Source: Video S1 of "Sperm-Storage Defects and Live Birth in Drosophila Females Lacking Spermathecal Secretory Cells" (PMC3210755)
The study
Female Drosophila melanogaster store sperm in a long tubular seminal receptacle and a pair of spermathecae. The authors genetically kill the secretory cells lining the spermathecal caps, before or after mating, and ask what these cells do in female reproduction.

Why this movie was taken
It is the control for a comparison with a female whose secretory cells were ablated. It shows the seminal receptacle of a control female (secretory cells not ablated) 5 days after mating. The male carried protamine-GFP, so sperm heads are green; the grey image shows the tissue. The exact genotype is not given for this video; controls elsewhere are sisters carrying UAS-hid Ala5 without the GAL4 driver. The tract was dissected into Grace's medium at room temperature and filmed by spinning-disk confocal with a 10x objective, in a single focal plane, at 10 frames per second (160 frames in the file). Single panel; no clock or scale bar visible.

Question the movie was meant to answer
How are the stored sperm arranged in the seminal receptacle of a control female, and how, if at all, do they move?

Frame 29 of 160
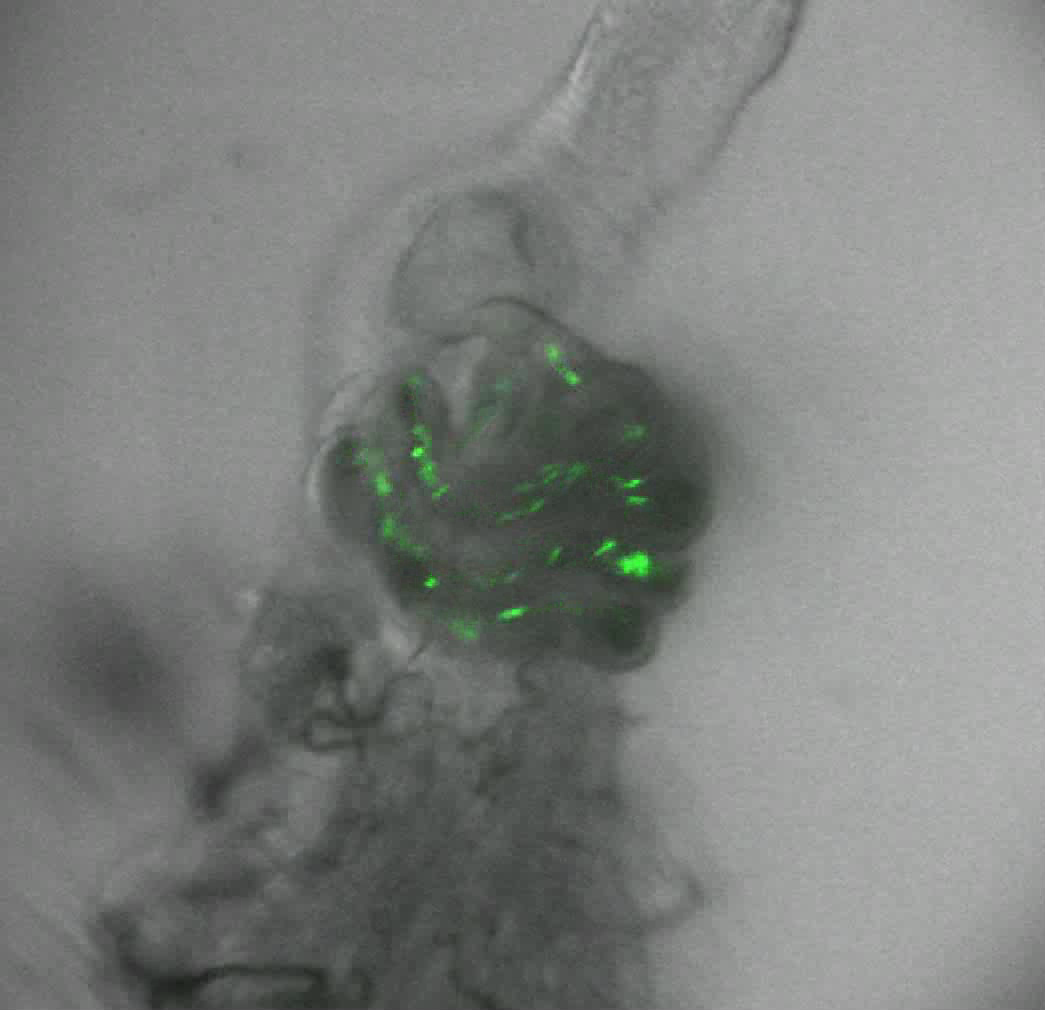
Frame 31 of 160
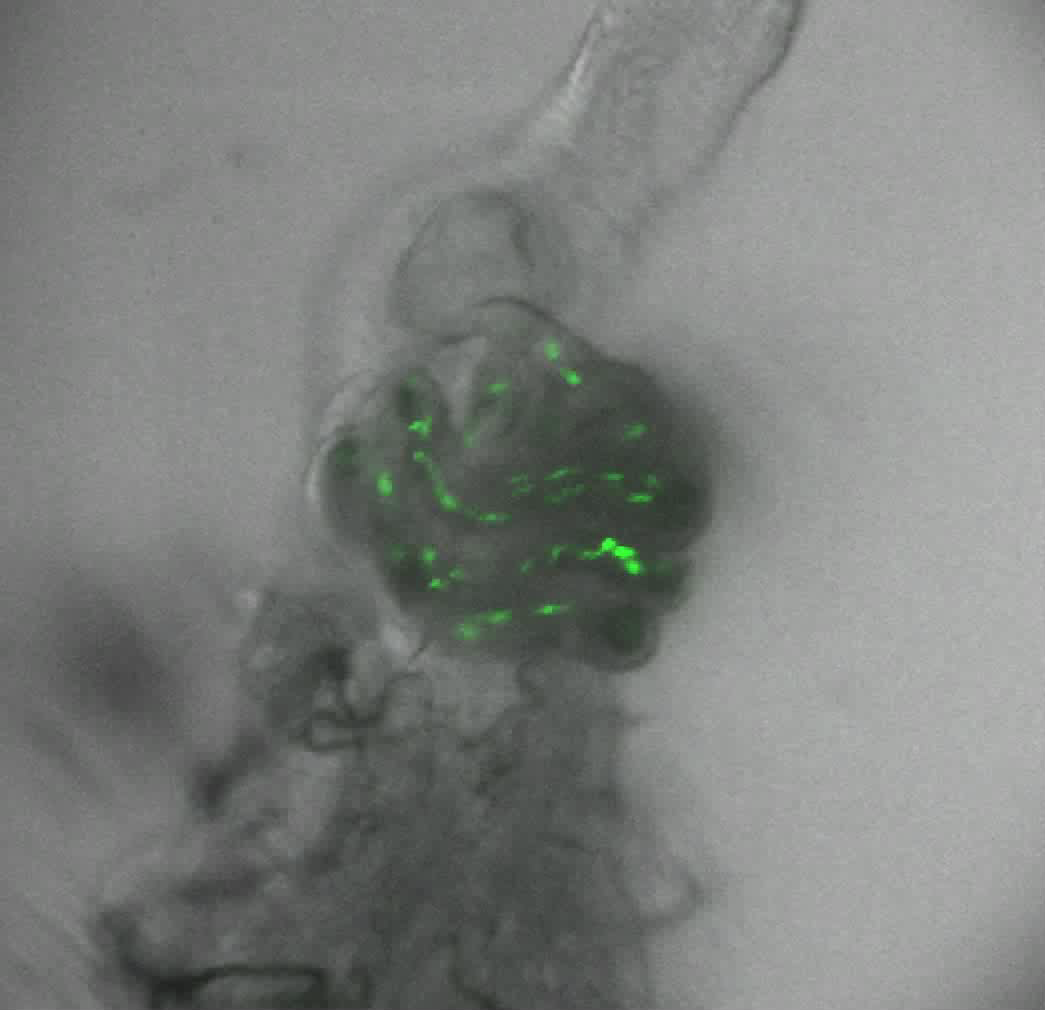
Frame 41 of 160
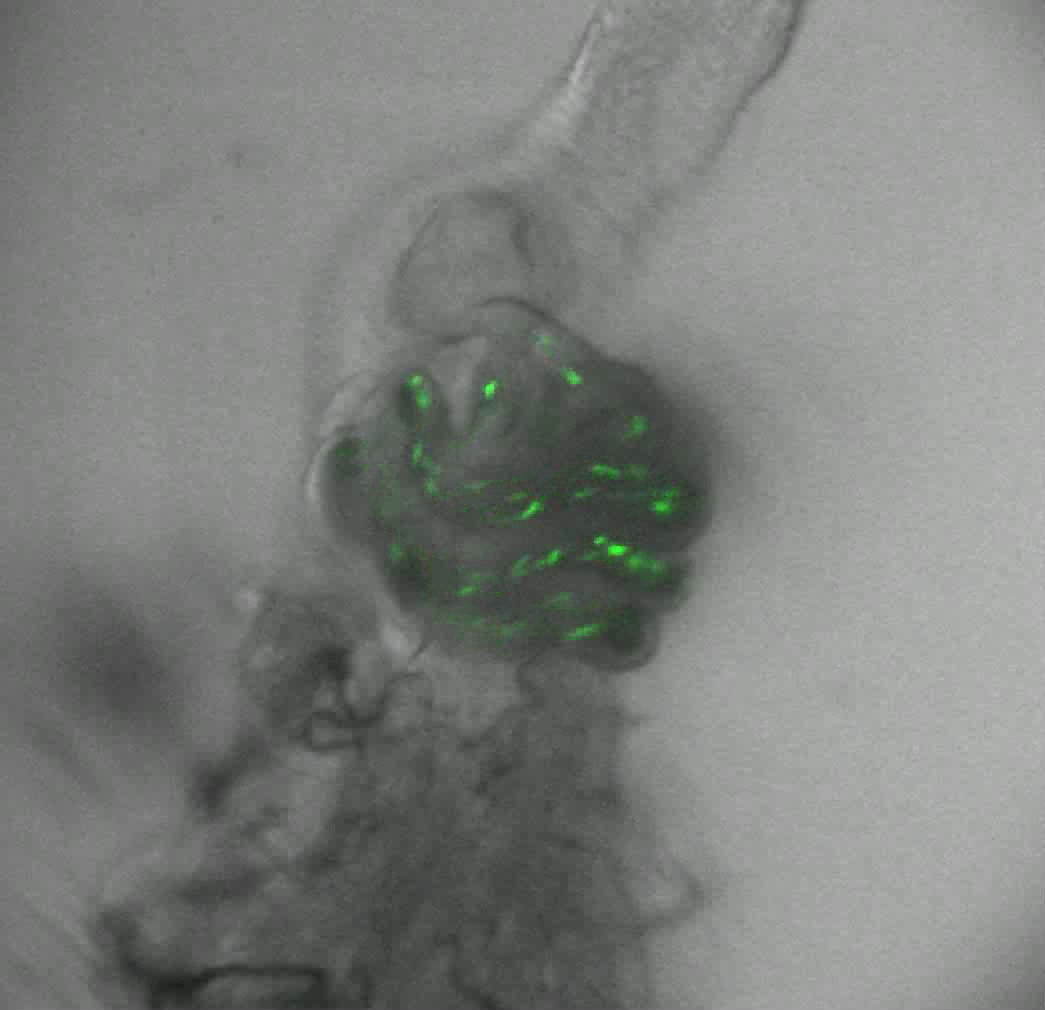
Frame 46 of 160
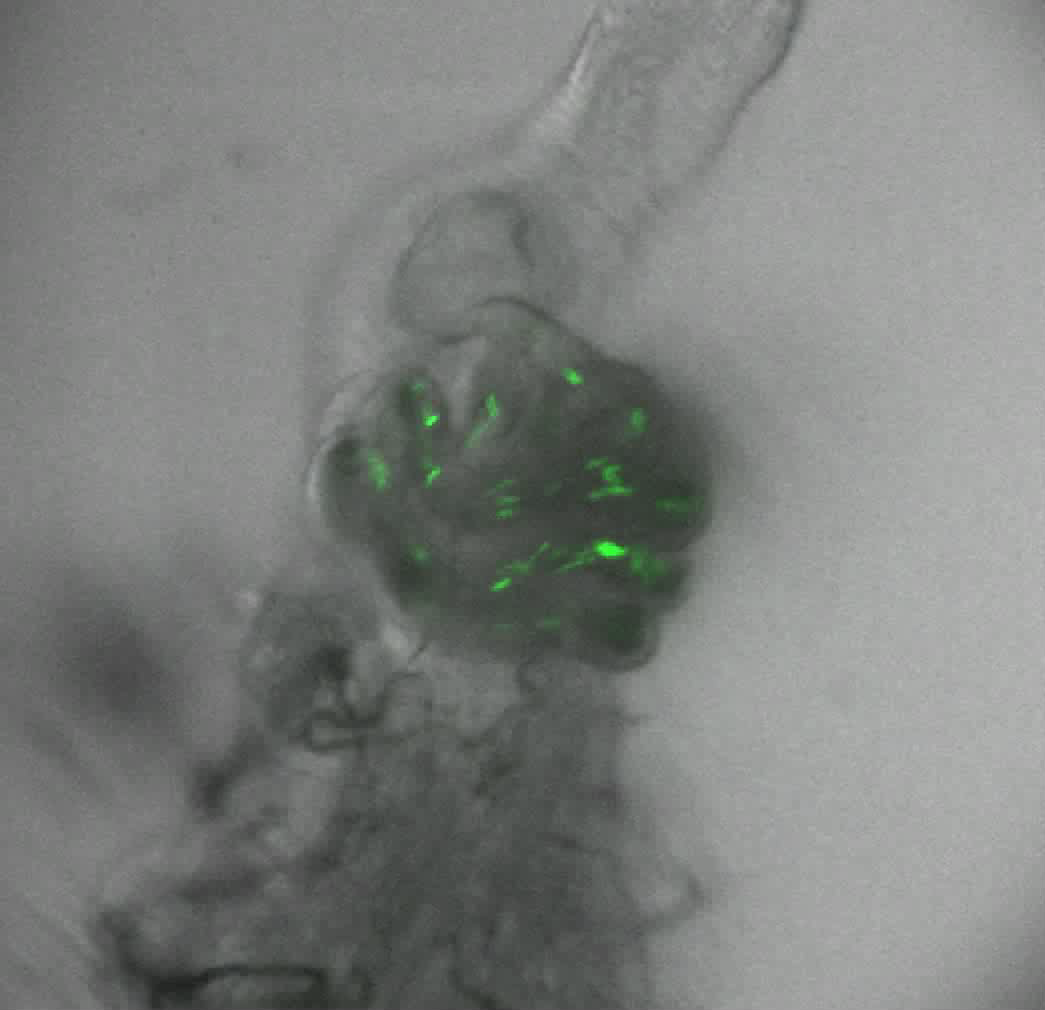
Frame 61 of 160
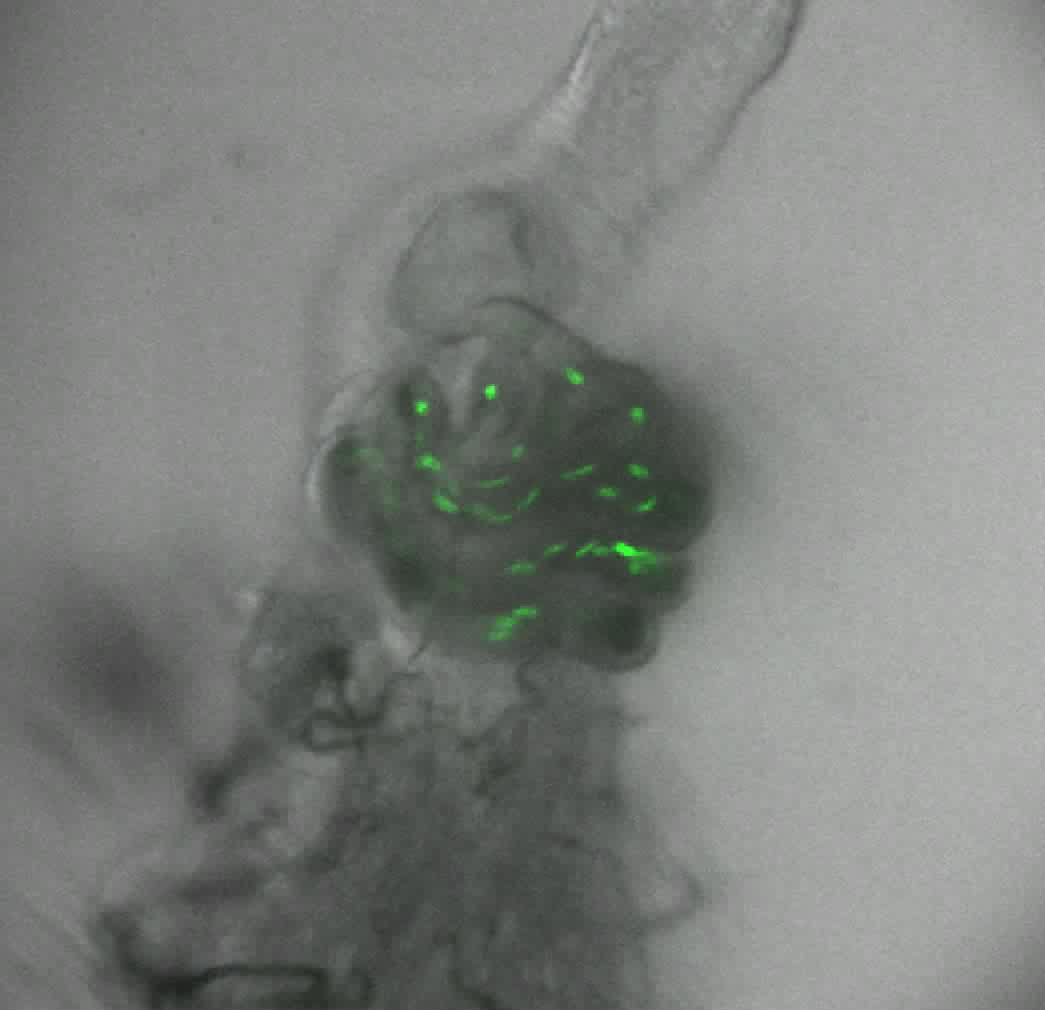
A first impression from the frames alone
Small convoys enter a usually empty limb in two episodes that coincide with passes in the neighbouring limb. Seen: a head appears beside the fold around frames 31-41 and one moves down the limb by 46-55, while another follows from the same starting site by 60-64. The limb then holds no distinct bright head through roughly frames 70-121. Heads reappear at 127-141 and again move down in 146-151, with a second behind. Both episodes overlap the late part of the passes beside the parked head, and the arrangement at about frame 37 closely resembles that at 141. Inference: the two limbs may be one arch, partly out of focus, along which sperm travel in batches. Gating by a narrow bend or by local wall muscle is possible.

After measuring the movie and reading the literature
Sperm pass a bend; batch gating not shown
In one control fruit fly's sperm-storage tube, four sperm heads came into view at the same bend in 16 seconds and three of them were followed down a short stretch of tube, but four events in one film are too few to tell convoys or a gate from sperm that simply arrive one by one.

What cannot be settled comes first. One control film of 160 frames shows four sperm heads in the limb in question. There is no second control, no view out of the focal plane and no usable view of the wall. My gap test would detect true pairs only about 1% of the time. Convoys and gating are therefore not shown, and not excluded.

What is seen is real. Five days after mating, heads appear in a short limb near the oviduct at frames 30-69 and 127-160, with none in focus between. Three of the four move down it; the fourth hardly advances. Each 'convoy' is thus two heads.

The recording has two traps. The green signal slides about 16 pixels right in all parts of the organ while the grey image does not, so grey cannot report wall contraction. And the film holds old colour blocks between keyframes, which blurs disappearance times. With drift removed, the three heads follow one path. Two of them wait at the same point; the third passes within three frames, about six pixels away.

The preferred reading, inferred, is sparse traffic of individual sperm past a bend that crosses the focal plane. A head climbing through the plane would look round and stationary. Heads A and B are indeed rounder while waiting than while descending; head C is not, which counts against this account for C. Its wait of 13 frames could be real hesitation.

The timing requires no batches. A largest gap this long occurs in 31% of simulations with four independent arrivals, though in only 10% when it must separate two pairs. Other sparse windows in the organ have gaps of 58 and 94 frames, against 78 here, while busy ones have none above 10. Overlap with the neighbouring limb is 40 frames against 43 expected, and the order differs between the two episodes: entry 17 frames after the first neighbour pass, 4 before the second. Speeds of 3.8, 8.0 and 5.7 pixels per frame argue against one shared push.

Whether the limbs are one arch stays open. None of four heads was followed across. The first head of each episode was a different sperm from the neighbour's passing head; only B could be the same, and it would have had to move faster than the heads in the neighbour.

The source paper reports motility from this film. The nearest known work, PMC3098850, tracked individual sperm in the receptacle. What remains new is the timing of four heads in one female, too little for a general claim.

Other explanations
1. The limbs are one arch joined out of focus: open, about 45%; compatible with the preferred reading. For: neighbour heads leave up and left near (545,338), and C's precursor comes from the upper right. Against or missing: 0 of 4 heads were followed across. A and C were in or near the limb while the neighbour's pass heads were still visible, so are different sperm. Only B could be the first pass head, last seen about 44; that needs roughly 70 px in 13 frames (5 px/frame), against about 1-3 px/frame in the neighbour and 8 for B in the limb. C would need over 70 hidden frames, as no in-focus head left the neighbour's top between about 45 and 118. 
2. Convoys synchronised with the neighbouring limb: about 8%. Overlap 40 frames against 43 expected by circular shift, P=0.58; 86% of shifts let both passes overlap. Only two passes, so the test is weak. 
3. Gate at a narrow bend or by wall muscle: about 7%. For: waits of A and C at one place. The wall cannot be assessed: grey does not follow the green drift, so still grey is not evidence of a still wall. 
4. Heads enter from the diagonal arm: about 15%. Diffuse signal precedes A there (14-28), but appears at many other times. 
5. Focus change creates the episodes: about 5%. The parked head stays visible throughout, while heads travel 65-70 px.

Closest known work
Nearest: PMC3098850 (opened, passages): tracked individual double-labelled sperm in uterus and seminal receptacle; 220 of 222 had the head trailing the tail. Same: individual heads moving along the receptacle. Differs: shortly after mating, and about direction, not intermittent passage; tails are not visible here. 
PMC3210755 (opened): same movie; motility without timing or paths. 
PMC3210743 (opened, commentary): stored sperm swim actively in both organ types; muscle contraction implicated in storage. 
PMC10847118 (opened): coiled blind tube, narrow slit-like proximal and wider distal lumen, circular muscle; anatomy, not traffic, in the passages read. 
PMC10917510 (opened): octopamine calcium transients in the storage organs. PMC7523561 (opened): in vivo swimming velocity as a trait. PMC10786823 (opened): mutant sperm that do not swim in the tract. None of the passages read describes convoys or gating in the receptacle. 
What is left as new: only the timing of four heads at one bend in one movie, which supports no general claim.

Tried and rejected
Following heads across the out-of-focus gap with high-gain and drift-corrected kymographs: 0 of 4 followed. Circular-shift and uniform-event nulls: no departure from chance, but about 1% power for the gap test, so uninformative as an exclusion. Grey motion as a wall-contraction readout: unusable; whether the grey is one repeated still could not be settled, and a check ended in an error before the second movie. Head rounding as a sign of movement along the optical axis: seen in A and B, not C. Diagonal arm as the source: too diffuse and too frequent. Video S2 as a comparison: no moving heads. Literature searches: nothing closer found.

